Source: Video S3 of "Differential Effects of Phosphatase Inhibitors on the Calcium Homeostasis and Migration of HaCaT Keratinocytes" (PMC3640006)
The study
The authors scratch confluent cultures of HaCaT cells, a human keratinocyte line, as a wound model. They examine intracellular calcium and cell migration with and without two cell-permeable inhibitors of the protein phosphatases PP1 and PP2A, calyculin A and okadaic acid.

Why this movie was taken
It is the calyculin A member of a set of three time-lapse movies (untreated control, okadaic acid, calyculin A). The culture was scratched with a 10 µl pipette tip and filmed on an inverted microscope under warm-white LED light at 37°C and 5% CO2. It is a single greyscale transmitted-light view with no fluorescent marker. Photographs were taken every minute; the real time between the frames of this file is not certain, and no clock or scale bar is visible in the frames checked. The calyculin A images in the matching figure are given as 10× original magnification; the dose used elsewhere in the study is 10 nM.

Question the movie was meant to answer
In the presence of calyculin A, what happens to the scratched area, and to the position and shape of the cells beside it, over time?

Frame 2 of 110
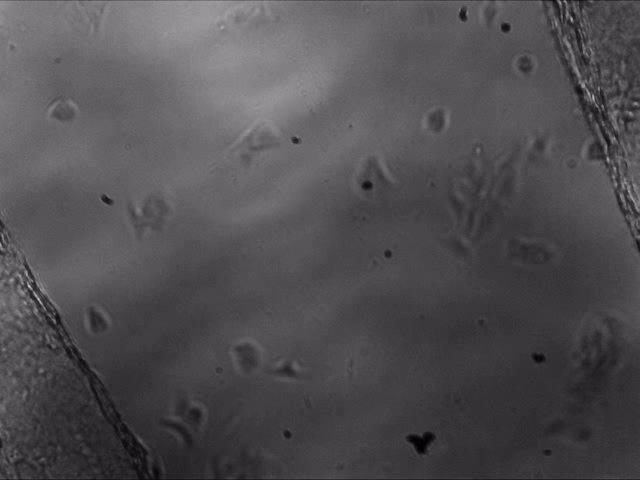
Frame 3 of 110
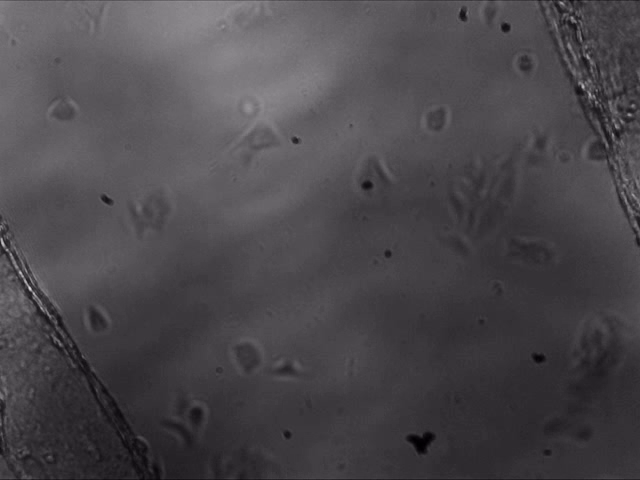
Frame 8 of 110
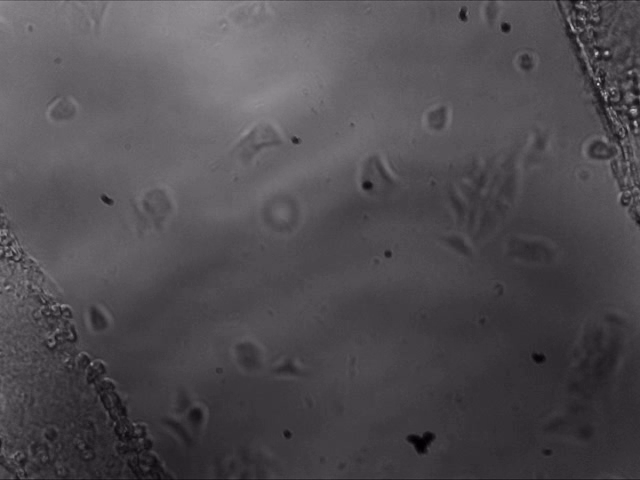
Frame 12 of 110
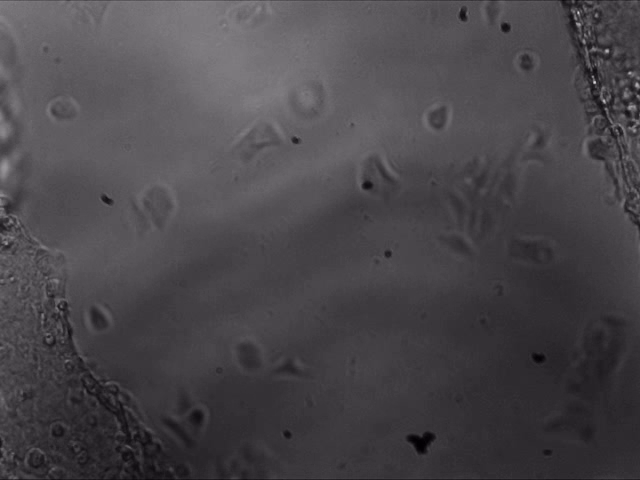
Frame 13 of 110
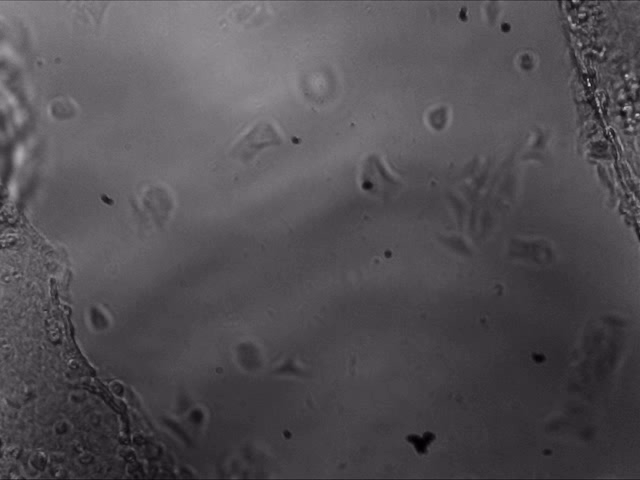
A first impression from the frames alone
A cell left behind by the early recoil may stay anchored for most of the movie while the sheet slides over it and its neighbours arrange around it. Seen: a rounded cell stands clear of the right-hand margin in frames 2-13 and is then covered. From about frame 32 a large, pale-bordered cell appears inside the sheet at nearly the same place. It stays there to about frames 72-75 while cords and beads move past, and around frames 38-49 neighbours look radially arranged about it. The teardrop cell on the left also leaves a dark spot at its original place after being overrun. The notes treat the early left-behind cell and the later large cell as unrelated. Inference: both may be one strongly adherent survivor, overrun rather than pushed or absorbed, acting as a fixed obstacle that the sheet deforms around. Such obstacles could locally slow or wrinkle a sheet. The identification rests on matching position by eye.

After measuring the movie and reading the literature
Some left-behind bodies stay as sheet passes
In one scratched skin-cell culture given calyculin A, three of twelve cells, clumps or cell-like bodies lying in the wound were followed staying at one spot to the end of the movie while the returning cell sheet moved past them; whether the sheet goes over them could not be shown.

What could not be shown comes first. One transmitted-light plane gives no depth, so 'the sheet passes over' is inference. A substitute test, matching sheet texture from one side of a body to the other, failed at the main body and was too weak at two others. No other movie offers a comparable case.

What is seen is clear. The first reader suspected that a rounded cell exposed by the early recoil was the same as a large cell later inside the sheet. The body at (600,150) px is present in every frame through the critical interval 13-32 and on to frame 110. Its centroid wanders by a few pixels while sheet beside it moves about 3-6 px per frame until frame 33. A bead crosses its lower edge. Its outline keeps changing, so it is probably alive, but for that reason its late match to the first image falls below chance; late identity rests on unbroken position.

Of twelve wound-bed objects reached by the sheet, three are followed in this way, including the teardrop on the opposite side. Two more match their old image at or near the margin, four do not match, and three are mixed. So staying put is not general.

The 'fixed obstacle' idea is neither shown nor excluded. Around the teardrop all sides of the sheet move. Yet during covering the median speed near each body is lower than farther away: 3.0 against 3.6, 3.6 against 5.1 and 4.5 against 4.7 px per frame, with overlapping ranges. Later flow beside two bodies is uneven. Radial neighbours at frames 38-49 are not found; a later fan below the body was picked after looking.

The best account is bodies stuck to the glass with a partly loose sheet sliding over them (60%); flow or rearrangement around them is the main rival (30%). Two of the three bodies could be dead. Calyculin A need not be involved: three of four isolated cells never covered also stay in place.

The paper reports failed closure only, and Fig. 5 shows the cells without comment. The nearest opened work has keratinocytes bypassing hair follicles. What is left as new is small: three bodies in one unreplicated movie. It is mainly a caution that edge advance here may partly be re-spreading of a loose sheet. Confocal stacks with labelled survivors would decide.

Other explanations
1. In-plane rearrangement: the sheet flows around the bodies or they are taken into the layer. 30%. For: texture carry-over failed at (600,150); modest slowing nearby; bright border after frame 30 and a later fan. Against: bead crossing; movement on all four measured sides of (98,319) without deflection.
2. A different cell arrived from deeper in the sheet: 6% for (600,150). For: wider outline after frame 28; late template match below null. Against: dark body present in every frame 13-32, unbroken band.
3. Dead or inert bodies stuck to the glass: about 20% for (600,150), about 50% for the other two, which scarcely change. Camera dust about 2%: halos and late shape change speak against it.
4. Sheet slides beneath the bodies: about 5%; loosely held bodies should drift with it.
5. Anchoring caused by calyculin A: cannot tell. Never-covered isolated cells mostly stay too: (375,177), (248,357) and (287,368), 3 of 4; the fourth, (257,140), falls to a match of 0.55-0.69 with shifts up to 8 px. No untreated comparison exists.

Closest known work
Nearest opened: PMC7723264, mouse scratch wounds in which basal keratinocytes bypass immobile hair follicles by exchanging neighbours. Same: a keratinocyte sheet meets fixed obstacles. Differs: in vivo, large obstacles, flow around them. Left as new: single small bodies left in a culture scratch that stay in place inside the re-spreading sheet, in one treated culture.
PMC4309897 (opened): keratinocyte sheets close non-adherent gaps as suspended tissue; same possibility of advance without adhesion, no bodies underneath.
PMC8918985 (opened): fish keratocyte sheets with non-adhering bridging cells; no overrun cells.
PMC3167843 (opened): sheet retraction after denudation; no left-behind cells re-covered.
PMC5407900: abstract only, grafted keratinocyte sheet on gel.
Nine searches found no closer case; they cover openly licensed titles and abstracts only.

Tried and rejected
Stage drift (zero). Fixed dots as proof of a transparent sheet (not used: similar dots stay in an empty okadaic-acid frame). Radial order at frames 38-49 (absent). Lower-sector fan at 49-73 (present, post hoc). Flow map with 25-px windows that included the body (replaced). Epoch self-correlation with a wide null (replaced). Texture carry-over (failed at one body, too weak at two). The earlier wording 'hardly disturbed' and 'no slowing' (withdrawn: medians near the bodies are lower at all three during covering).

